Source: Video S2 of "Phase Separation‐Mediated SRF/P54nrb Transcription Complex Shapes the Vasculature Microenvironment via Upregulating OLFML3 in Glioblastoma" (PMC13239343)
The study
The authors examine how SRF and P54nrb act in glioblastoma cells and tumour blood vessels, and test the physical properties of the nuclear puncta in which the two tagged proteins are seen.

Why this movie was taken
It appears to be a fluorescence recovery after photobleaching (FRAP) test on a punctum in a live cell, probably a human 293T cell transfected with mCherry-P54nrb (the cell line is not stated for this assay). Red is mCherry-P54nrb; no other channel is shown. Single panel, strongly magnified; the paper does not label the structures in the frame. The bleach time and bleached area are not given. The printed clock runs from 0:00:00 to 0:03:21.884. No scale bar is visible.

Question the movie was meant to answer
How does the red signal change over time after photobleaching, and where?

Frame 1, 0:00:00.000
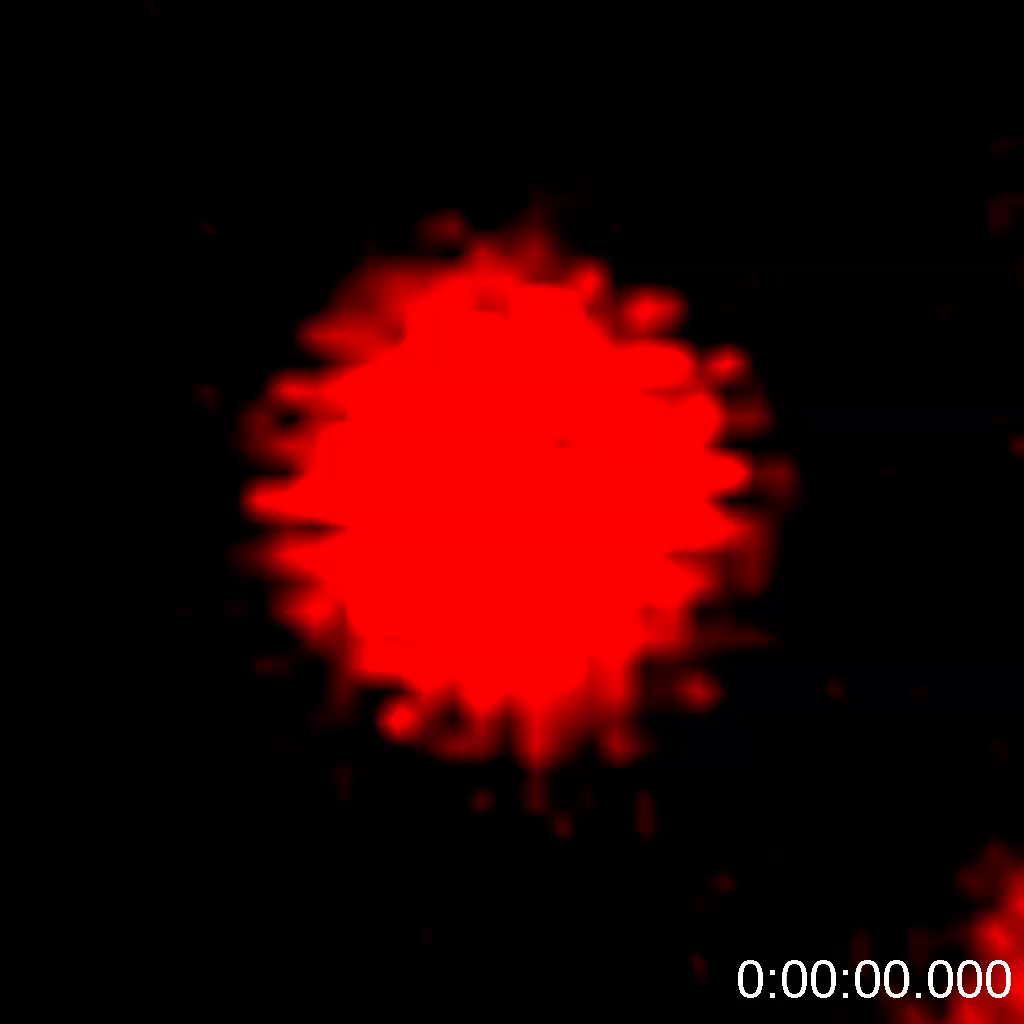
P54nrb (also called NONO) is a nuclear RNA- and DNA-binding protein that pairs with relatives such as SFPQ. From other work, it carries RNA-recognition motifs, a coiled coil that supports oligomers, and disordered ends, and with the long RNA NEAT1 its family seeds paraspeckles [PMC12848012]. Here the mCherry-tagged protein is concentrated in one rounded nuclear body. A wider two-channel view of the same nucleus places it near the nuclear edge, among dozens of similar bodies, and shows a second tagged protein, probably SRF, in it too. Such a body could be a liquid-like condensate, whose molecules keep exchanging with a dilute pool in the nucleoplasm, or a more solid assembly that holds them in place. Photobleaching helps to separate these: it destroys mCherry's fluorescence without removing the protein, so lasting recovery should come mainly from unbleached molecules moving in.

At this moment the punctum is full of fluorescent P54nrb and shows no bleached zone, so this is probably the pre-bleach state. The surroundings are almost dark here, but the wider view shows a faint nucleoplasmic haze, so a dilute pool is hidden by the display contrast. A second punctum lies partly out of view. The interior is saturated, so internal differences are hidden, and the comb-like edge probably reflects line scanning and magnification, not protein projections.

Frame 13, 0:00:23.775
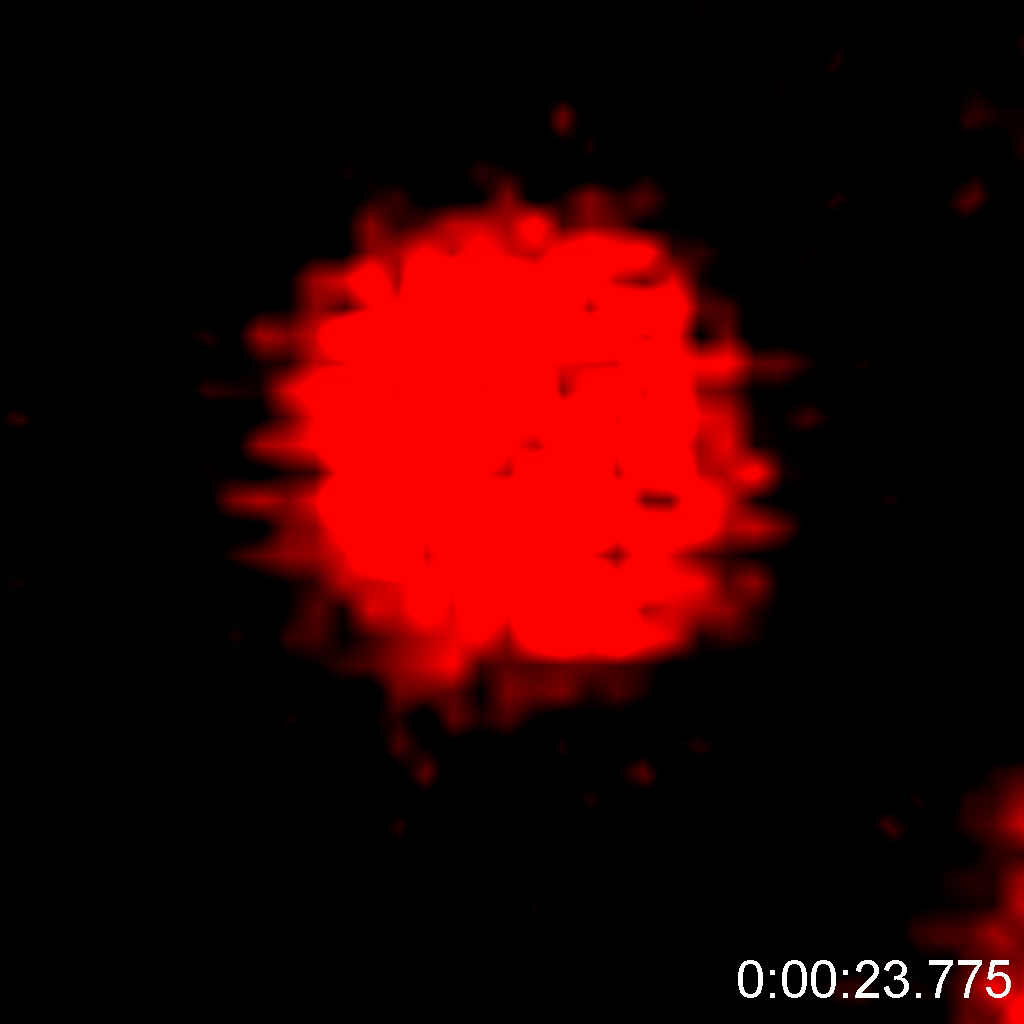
The punctum keeps its mCherry-P54nrb over these 24 seconds: it remains one compact, roughly round body with no clear bleached zone, so recovery cannot yet be judged. The punctum and the neighbouring P54nrb-rich structure shift slightly in the same direction, which points to drift of the nucleus, cell or stage rather than independent movement of the body.

A steady signal does not mean that the molecules are still. P54nrb could be leaving and entering at equal rates, and fluorescent molecules replacing fluorescent molecules would be invisible before bleaching. The outline changes from scan to scan without lasting growth, shrinkage or budding, so it gives no evidence of surface flow.

Small dim gaps are now more numerous in one half of the punctum, but similar gaps came and went earlier. They probably reflect scan noise or slight imaging-induced bleaching that brings some spots below saturation; the start of a deliberate bleach is possible but not shown.

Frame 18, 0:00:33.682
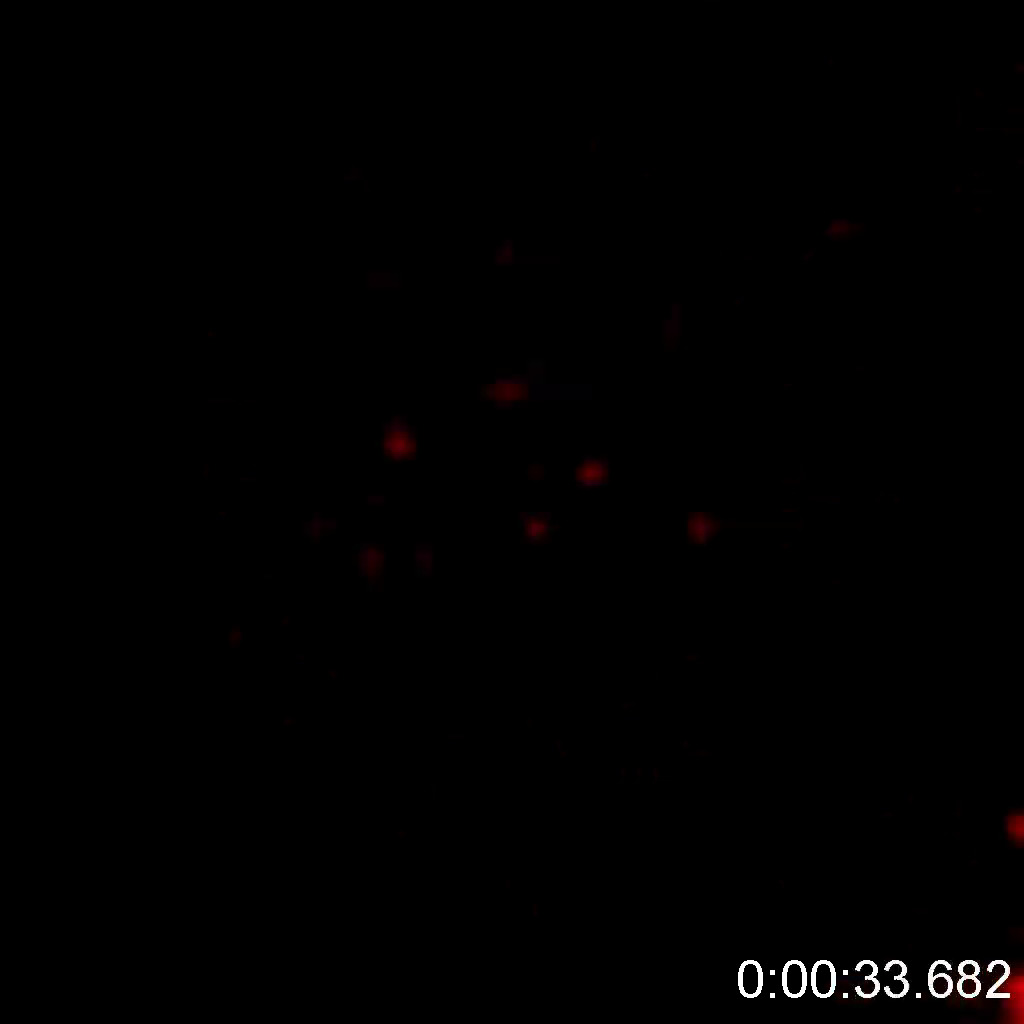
The punctum loses almost all visible mCherry-P54nrb fluorescence because a bleaching laser has destroyed the fluorophore, while the body itself remains. In the wider two-channel view of this nucleus, the second tagged protein, probably SRF, stays concentrated in the same rounded spot, so the assembly did not dissolve. The image is unchanged until 31.7 s, probably a held frame during bleaching, so the bleach can be placed only between 23.8 and 33.7 s, and the stillness says nothing about the protein.

The neighbouring punctum also loses about a third of its P54nrb signal but none of its partner signal, and bodies elsewhere in the nucleus keep theirs. That pattern points to stray bleaching close to the target, not to a focus or detector change.

With essentially the whole punctum bleached, little fluorescent protein remains inside to redistribute, so recovery would depend mainly on unbleached P54nrb entering from the nucleoplasm. The body is not completely empty of signal: roughly an eighth of its former displayed level remains in the wider view, and this close-up's contrast hides most of it. The few faint specks here are residual signal or noise, not yet evidence of recovery.

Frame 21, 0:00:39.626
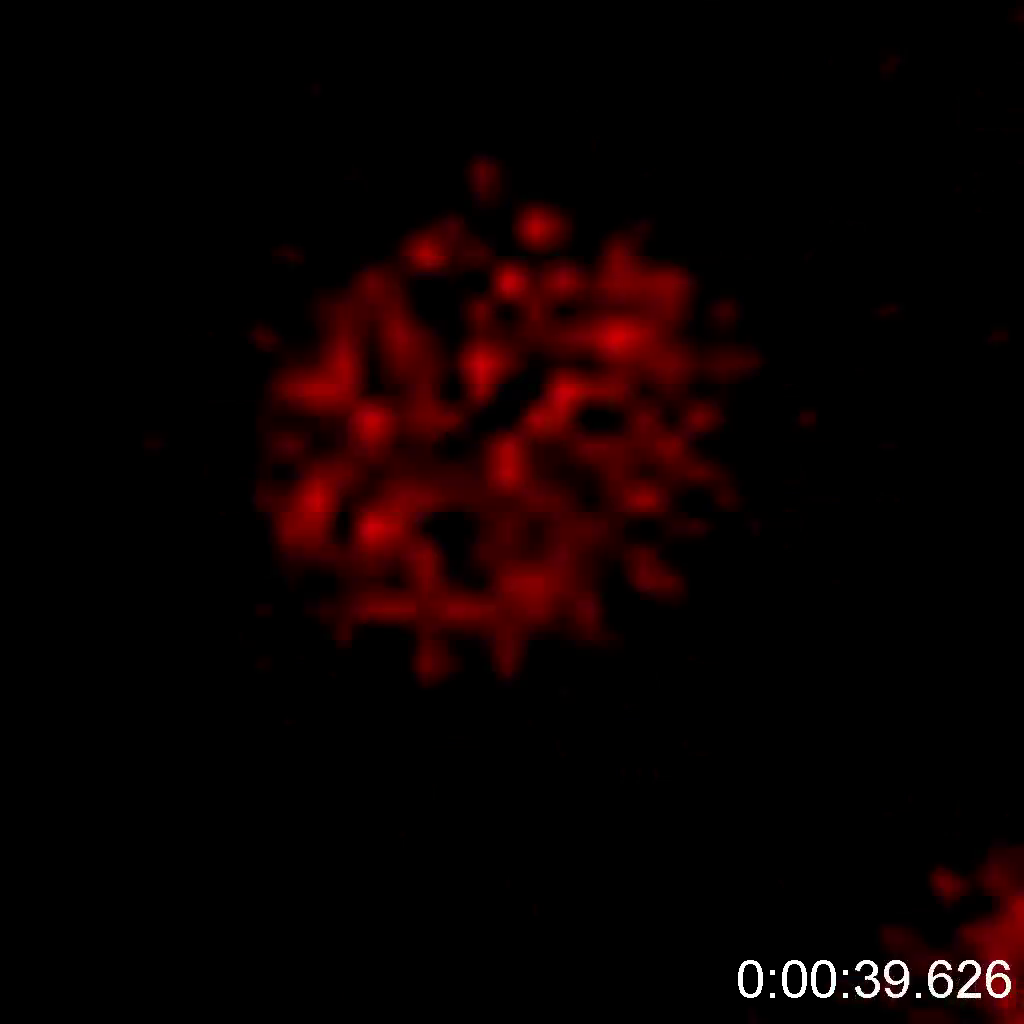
The punctum regains part of its mCherry-P54nrb signal, the first return after the bleach. Its rounded form reappears in place, supporting a body that persisted while its fluorophore was lost. The image is held until 37.6 s, so the return is dated only to between 33.7 and 39.6 s, and its true speed is hidden. By then about a fifth of the displayed pre-bleach signal is back.

Signal returns through the centre as well as the outer part, with no bright rim advancing inward, although the middle is on average about a tenth dimmer than the zone around it. Unbleached P54nrb probably enters from the nucleoplasm, from above and below the imaged plane as well as from the sides, so early signal at the centre does not by itself show fast mixing inside. The mottling is probably weak, noisy signal near the display threshold rather than internal compartments.

The neighbouring punctum regains some signal too, as expected if its stray-bleached P54nrb also exchanges. Distant bodies in the same nucleus do not brighten, so a shared change in focus or detection does not explain the return. In other work, mCherry's measured dark state reverts within about a millisecond [PMC13034455], too fast to matter here, but slower reversible states, seen over seconds with other fluorescent proteins [PMC4169462], could add a little.

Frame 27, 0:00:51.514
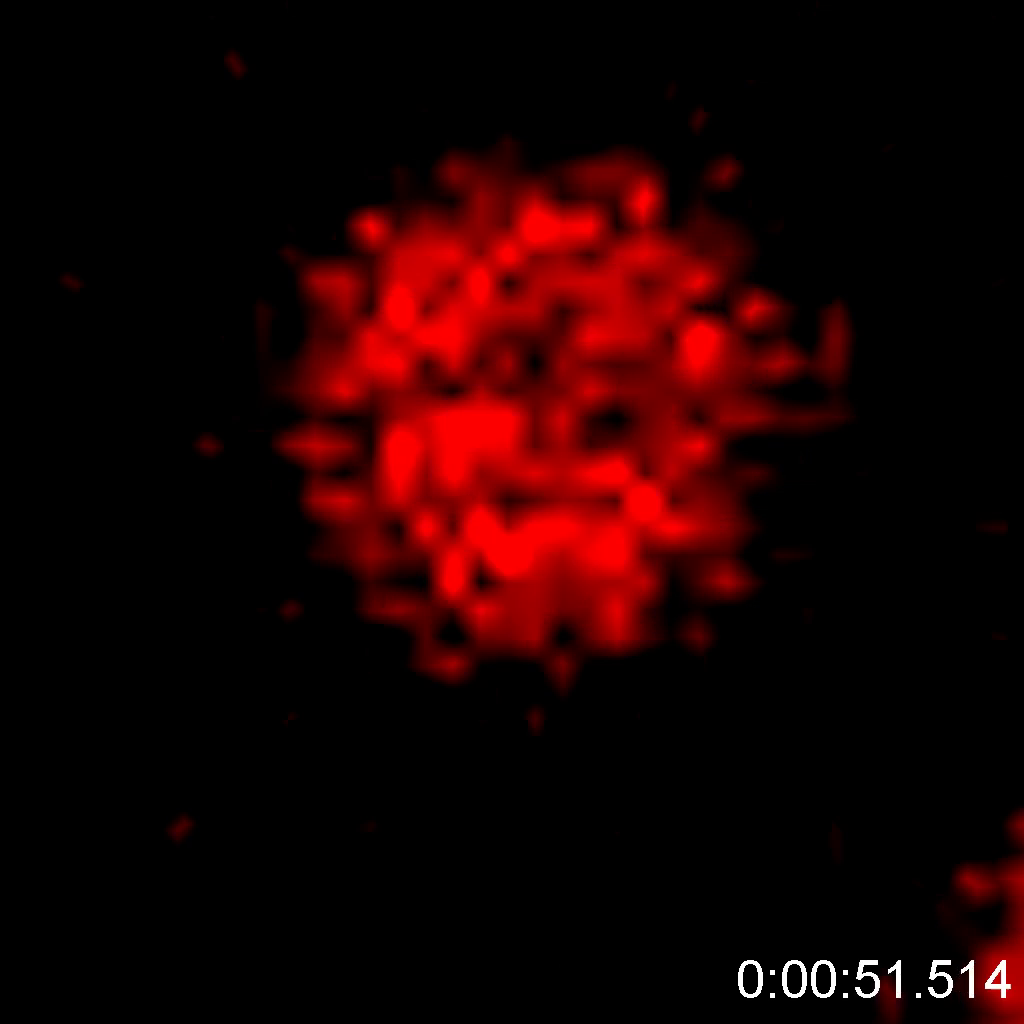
The punctum keeps regaining mCherry-P54nrb, most simply because bleached molecules leave while fluorescent ones enter from a dilute nucleoplasmic pool too weak to show at this contrast. The signal rises to about two fifths of its displayed pre-bleach total at 45.6 s and three fifths at 51.5 s. Some patches now approach saturation, but gaps remain. New images have appeared only about every 6 s since the bleach, so the steps do not mean P54nrb arrives in bursts.

The gain again includes the interior, with no bright front moving inward. Averaged around the body, however, the middle is about a fifth dimmer than the zone outside it in both scans. The centre may therefore refill slightly later, by mixing or by slow unbinding, although noise in so few scans could give the same result. Bright patches change place between scans and are probably noise rather than stable subcompartments.

The neighbouring punctum appears dimmer at 45.6 s mainly because drift carries it out of view; in the wider view of this nucleus it keeps the partial signal it had regained. Bodies far from the bleach stay nearly steady, so the rise is specific to the bleached region.

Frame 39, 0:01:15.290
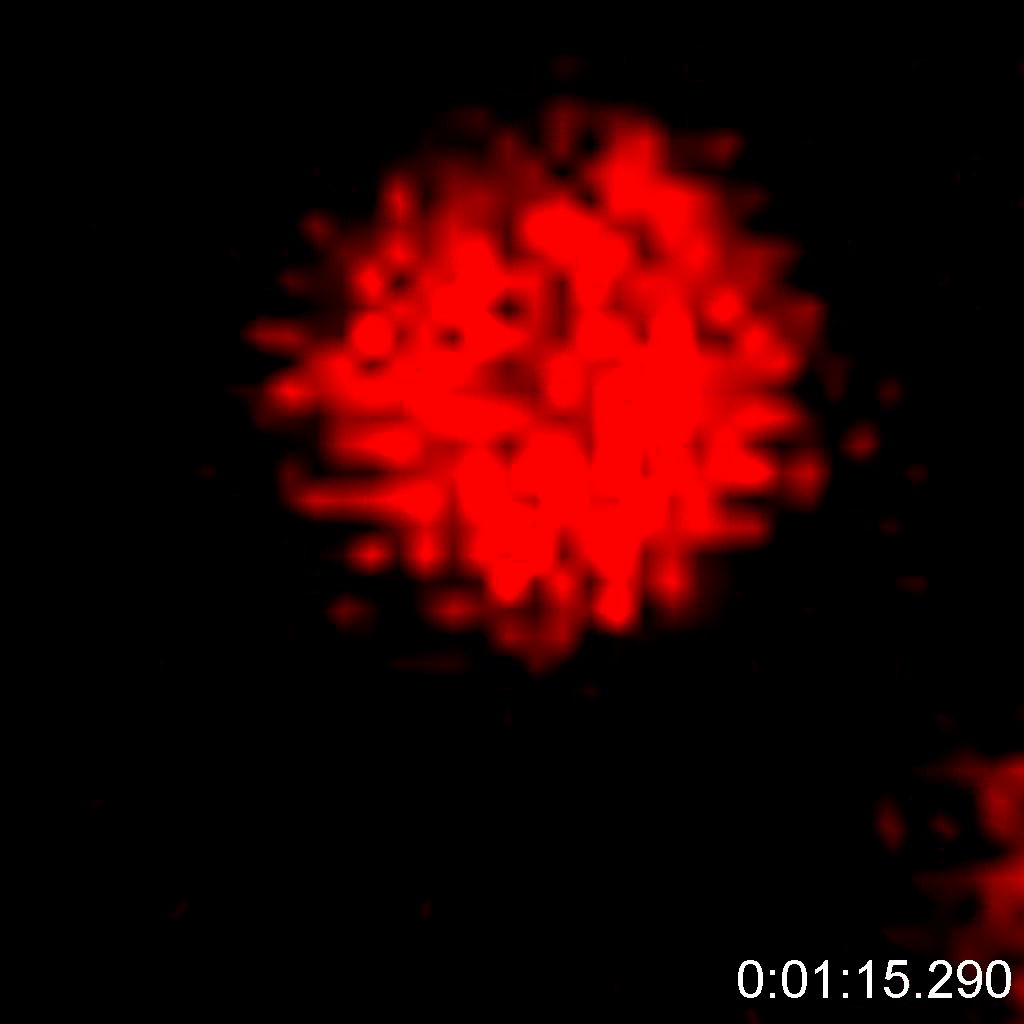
The punctum keeps replacing bleached P54nrb with fluorescent molecules, probably through exchange with the dilute nucleoplasmic pool. Its mCherry signal rises modestly by 59.4 s and clearly by 63.4 s; at 71.3 and 75.3 s, broad saturated patches have merged across much of the body. Dim gaps and a weaker margin remain, so recovery looks substantial but incomplete. Saturation now hides further gains, so an apparent slowing would not prove a plateau.

The body stays rounded and does not clearly enlarge, which fits turnover better than net addition of protein. The brightest region changes between scans, so it marks no fixed entry site or subcompartment. If mixing inside is fast, entry from the nucleoplasm probably limits this refilling over tens of seconds. The sustained rise makes short-lived mCherry dark states less likely as the sole cause.

The neighbouring P54nrb-rich structure shifts in the same direction as the punctum, consistent with drift, so its slightly greater visibility is not evidence of recovery.

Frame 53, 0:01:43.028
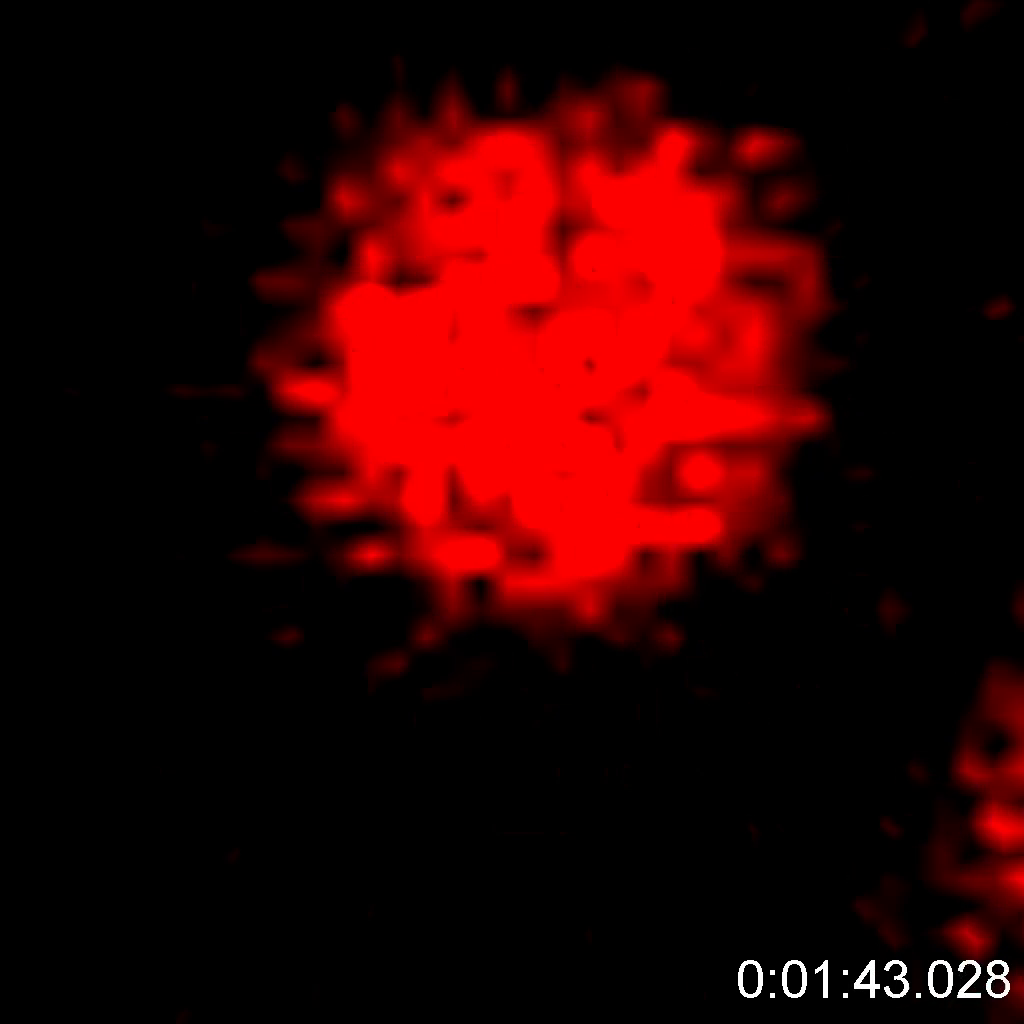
The punctum continues to refill with fluorescent P54nrb, more slowly as far as this display can show. The image is held until 79.3 s. The saturated area then spreads by 85–89 s and is broadest by 99 s, with no clear further gain at 103 s, when it covers about three quarters of its pre-bleach area. This could mean that exchange with the nucleoplasm is nearing balance, but saturation could also hide a continuing rise. A long-bound fraction therefore cannot be measured here.

Dim gaps recur near the centre from 75 to 93 s and have largely filled by 99 s. On average the middle is now as bright as the zone around it, so these gaps are probably noise, and any early delay of the interior is no longer visible. Saturation could hide a small one.

The body stays rounded, and its bright part is not clearly larger than before, which still favours replacement over net accumulation; only its faint outer edge has begun to spread. In other work, long NEAT1 RNA is required to assemble paraspeckles [PMC12863303]; a similar lasting scaffold here is only a possibility. The neighbouring punctum moves in and out of view, so it is a poor reference.

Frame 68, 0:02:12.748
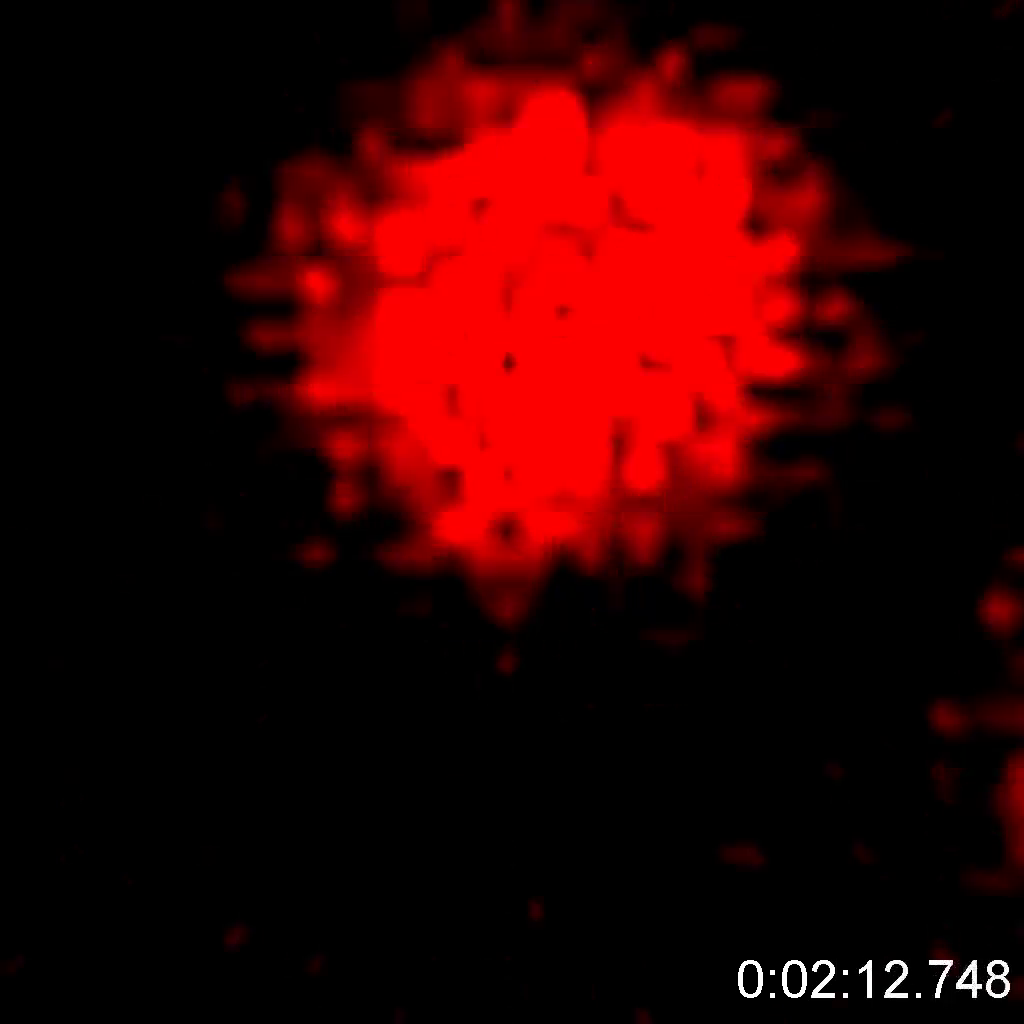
The punctum now holds its recovered mCherry-P54nrb with only a slight further gain, as expected if fluorescent molecules entering and leaving are approaching balance. The image is held until 1:47. The saturated area then fluctuates between scans, becoming patchier around 1:55 and more continuous by 2:13, and this late gain is no larger than the flicker. Saturation could still hide a slow rise, and bleaching by the imaging itself could offset continued entry: bodies elsewhere in this nucleus have lost roughly 15% of their displayed P54nrb signal since the start. An apparent plateau therefore cannot separate completed exchange from a slowly exchanging or retained P54nrb fraction.

The small dim gaps change place and mostly close, as noise would. The bright core keeps nearly its pre-bleach width, but the faint outline is now about a tenth wider, and the partner protein's outline widens similarly in the wider view. The body may have gained some material or loosened at its surface; a small focus change that softens the edge would look the same. P54nrb turnover within a persistent body remains the simplest reading of the recovery.

The neighbouring punctum shifts in the same direction but somewhat further, so drift is accompanied by slight turning or reshaping of the nucleus, or by local movement of the bodies.

